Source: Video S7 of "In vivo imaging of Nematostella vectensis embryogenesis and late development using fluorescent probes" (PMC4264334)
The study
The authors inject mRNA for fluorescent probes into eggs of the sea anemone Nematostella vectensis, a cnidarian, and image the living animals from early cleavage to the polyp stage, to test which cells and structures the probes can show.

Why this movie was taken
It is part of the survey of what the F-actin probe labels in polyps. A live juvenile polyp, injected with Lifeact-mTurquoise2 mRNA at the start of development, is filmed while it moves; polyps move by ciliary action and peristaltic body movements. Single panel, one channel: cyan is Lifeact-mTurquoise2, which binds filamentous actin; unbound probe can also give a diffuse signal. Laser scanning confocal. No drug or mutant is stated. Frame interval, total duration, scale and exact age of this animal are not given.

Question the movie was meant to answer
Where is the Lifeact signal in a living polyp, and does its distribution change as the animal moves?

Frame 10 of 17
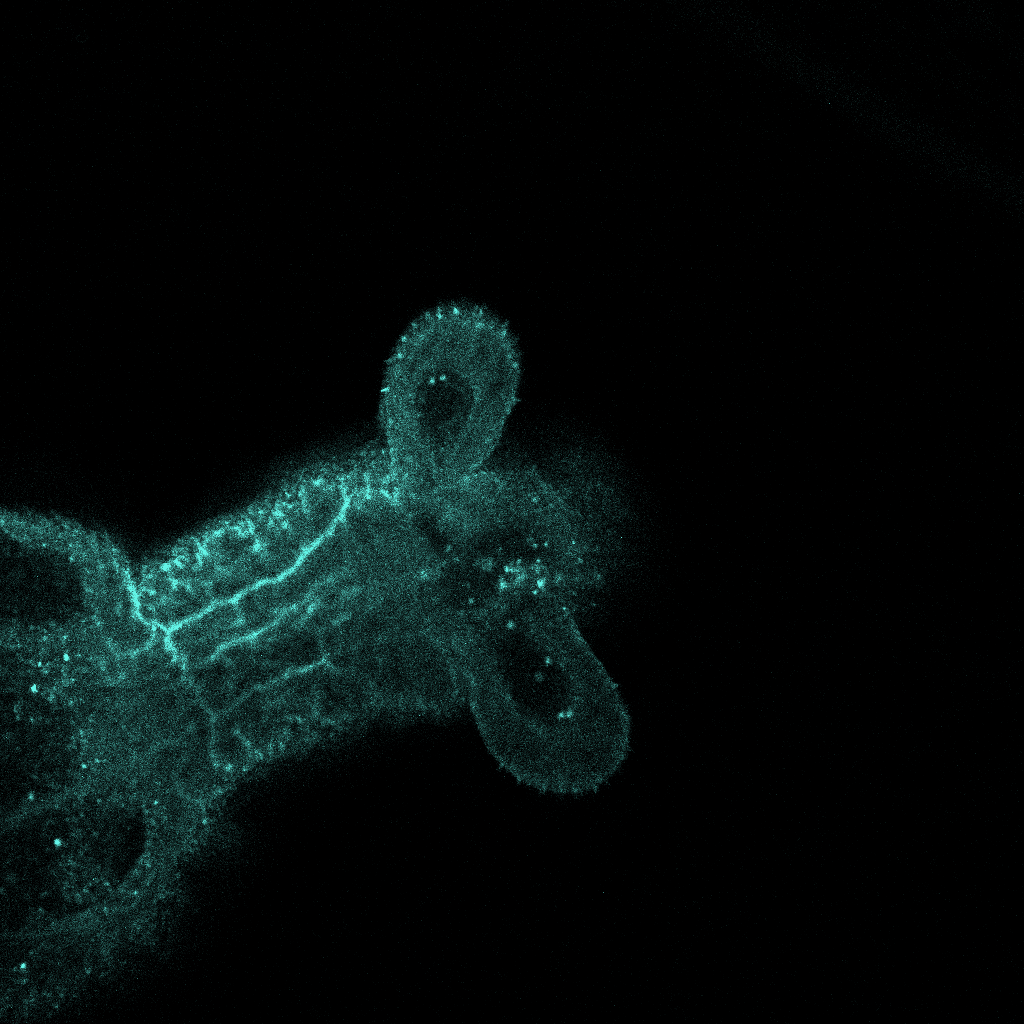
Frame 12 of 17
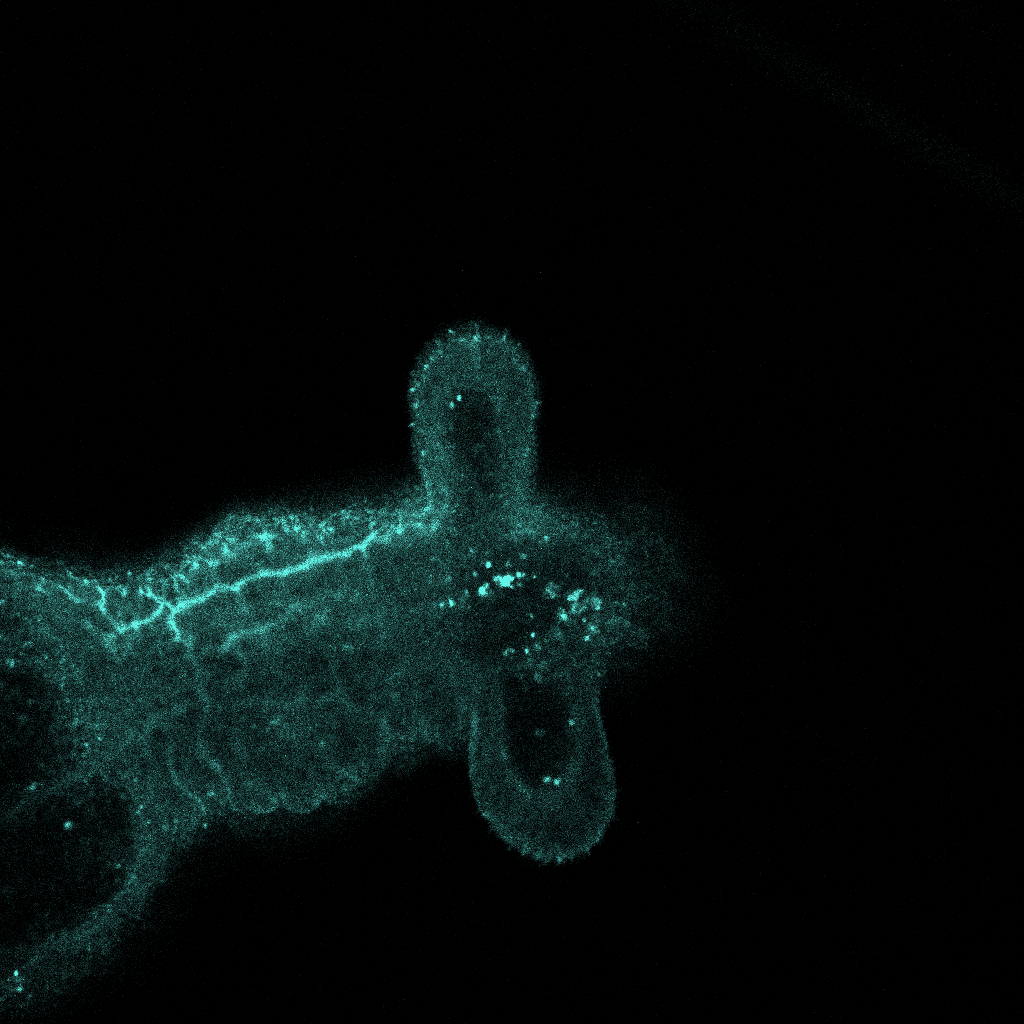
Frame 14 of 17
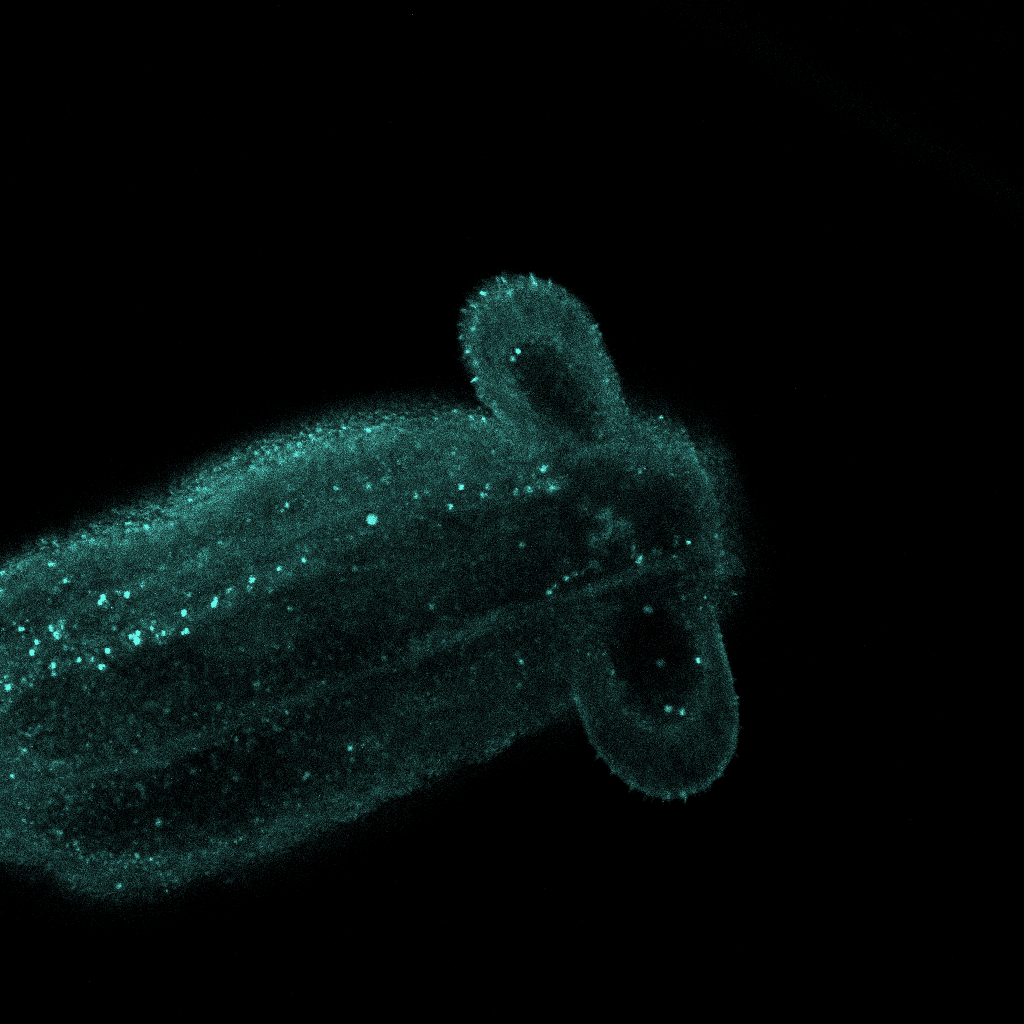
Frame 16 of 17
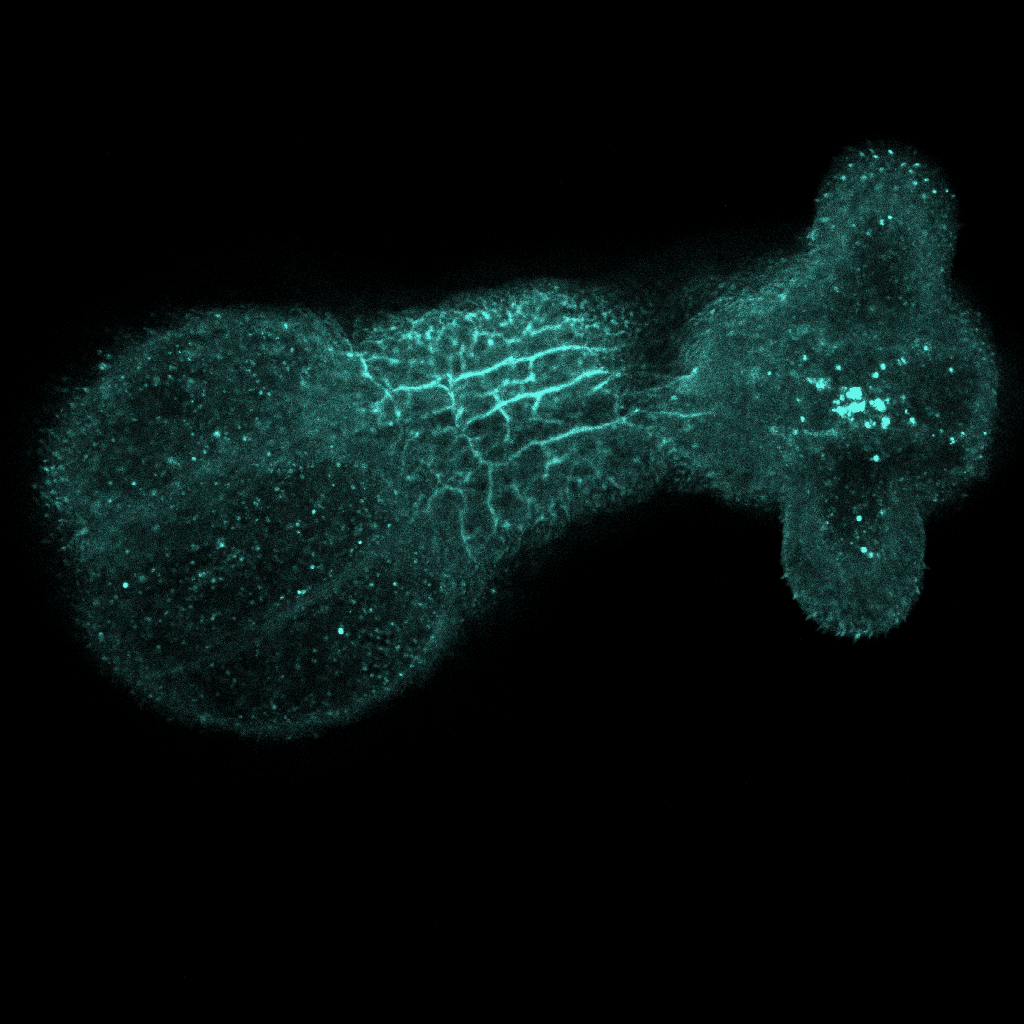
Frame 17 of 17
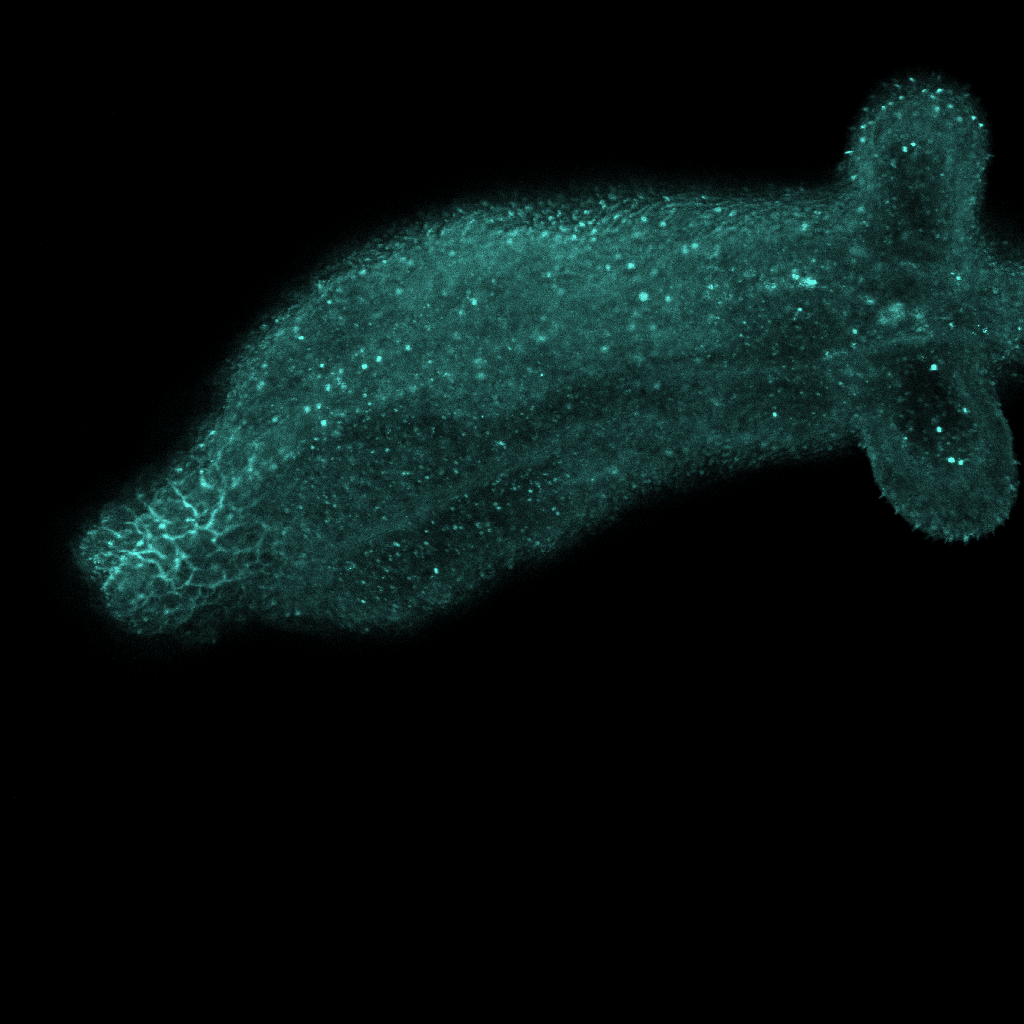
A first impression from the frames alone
Contracted wall shows a ladder-like or polygonal Lifeact net, which resembles a repeatable folding pattern. Seen: at the narrowed column, several roughly parallel lengthwise lines are joined by thinner cross-branches at nodes. At the contracted tip, a finer mesh has no preferred direction. Swollen wall in the same images lacks the net, so changed settings do not explain the contrast. Established: a compressed layer bonded to another layer can buckle with a characteristic spacing. Inference: the two geometries could reflect one-axis-dominated and two-axis compression, with the spacing set by wall thickness or cell size. The repeated lines could instead be muscle bundles or basal cell borders.

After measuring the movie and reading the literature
A squeezed polyp wall may crease along repeating lines
When one young sea anemone squeezed its body, the squeezed skin showed a net of bright actin lines that looks like creases, and one such net closely resembled the net seen in a later frame of the film, a match found for two of the three frames tested.

What cannot be settled comes first: there is one polyp, no depth stack, no membrane marker and no scale, so neither infolding nor its mechanism can be proved here.

A young anemone moves by squeezing its column. In four of four frames compared within the frame, squeezed wall carries a net of bright Lifeact lines (22-32 px of line per 1000 tissue px) while swollen or broad wall in the same frame has almost none (0-0.4). Acquisition changed during the film, but that cannot explain a contrast inside one frame. The net is therefore real and linked to contraction. The reader's distinction between an axial ladder and a finer directionless mesh is not supported: alignment is weak in both places and the tip is no denser. Spacing is variable. Frame 1 instead shows mainly transverse lines.

Creasing is the best reading, at about 70%. In frame 1 the outline turns inward and continues as bright lines, and frame 7's tip is lobed. Across ten frames, 41 of 52 line-outline contacts are at above-median concavity, but only five frames beat chance individually, frames 10 and 16 show no effect, and frame 1's contacts sit in an already concave waist. The paper's own stains of muscle and cell borders look different: parallel fibres, straight bundles and small polygons. Wall between lines is brighter too, so the authors' actin increase may contribute. Buckling mechanics were not tested.

The more interesting lead is recurrence, with mixed evidence. The nets of frames 10 and 11 match frame 16 (0.48 and 0.47, against 0.28-0.31 for mirrored or rotated versions), with long lines, a cross-branch and nodes superimposing. Of frame 11's line length, 62% lies close to frame-16 lines, against 25-44% for flips. Frame 12, the third frame of that contraction, does not match frame 16 beyond its controls (0.42 against 0.37-0.42), and frame 11 scores 0.41 against frame 5, so the margin over other frames is small. Frames 13 and 15 score 0.33 and 0.30, in line with the net being absent there, though they partly cut at another depth. If frames are stored in true order, this is one pair of contractions in one animal.

The source paper prints the net in Fig 6I and reports only increased signal at the constriction. The matrix paper PMC13089338, opened, shows a patterned collagen IV network that might guide folds, but the passages found report no such creases. What is left as new is the crease reading, its measurement, and tentative fixed sites. Folding of squeezed soft wall is ordinary; timed stacks with a membrane marker over several contractions would test the rest.

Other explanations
1. Actin gathering at contraction (the authors report an increase around the constriction). For: wall between lines is also brighter, 67-79 vs 41-44. Against as sole cause: line geometry and frame 1's inward outline. About 15% as main cause of the lines; may add to folding.

2. Muscle bundles coming into focus. For: the wall has ring and longitudinal muscle. Against: Fig 6G-H show packed parallel ring fibres and straight mesentery bundles, and longitudinal column muscle lies only in the eight mesenteries; the net is branched and kinked. About 8%. Some long lines could still follow mesenteries.

3. Cell borders. For: Fig 6J is a polygonal Lifeact net. Against: those polygons are close to its 3 um bar, while the net's lines run well over 100 px with 21-28 px gaps beside finer surface dots. No movie scale, so the size argument is inference. About 4% for long lines.

4. Net always present but out of focal plane. Cannot be excluded for frames 13-15. Less likely for frame 17's column and frame 16's swollen end. About 3%.

For recurrence: chance resemblance of nets with parallel long lines (frame 5 reaches 0.41, frame 12 to 16 gives no margin); frames stored out of order, so 10-12 and 16 are one contraction (settings change several times); or fixed anatomy beneath guiding the folds.

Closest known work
Nearest, opened: PMC4264334 (source). Same: the net is printed (Fig 6I) and contraction-linked Lifeact signal is reported. Left as new: reading the lines as creases, the within-frame measurement, and the tentative recurrence.

PMC13089338 (opened, passages): Nematostella wall matrix with undulating collagen IV in body segments and lateral bridges at segment borders. Possible scaffold for preferred folds; passages found describe no contraction creases.

PMC4088927 (opened, passages): Nematostella muscle anatomy; describes folded mesoglea within muscles, not transient outer-wall folds in the passages found.

PMC5576072 (opened, passages): Lifeact-GFP Hydra, actin in bud bending; no reversible contraction folds in the passages found.

PMC7452734 (opened, passages): Hydra contraction imaging; no wall folds in the passages returned.

PMC9565707 and PMC6849783 (abstracts only): simulated film wrinkles depending on loading history; human facial creases. Classical anemone work on wall buckling is recalled from memory, not found or read; it may already cover the ordinary part. Only open literature was searched (9 searches).

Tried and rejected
- Recurrence from frame 12: 12 to 16 gives 0.42 vs 0.37-0.42 for mirrored/rotated; a strip-only version also failed, 0.44 vs 0.41-0.47, and timed out.
- Recurrence in frames 3-5: similar by eye, but 12 to 5 gave 0.41 vs 0.38-0.44; 11 to 5 and 11 to 3 gave 0.41 and 0.39 with no mirrored control run. Not claimed.
- 10 to 12 was ambiguous, 0.40 vs 0.32-0.36.
- First outline test included head and tentacle outline; repeated on column only, where support is 5 of 10 frames.
- Finer, direction-free tip mesh rejected.
- Cross-frame intensity comparison rejected, settings changed.

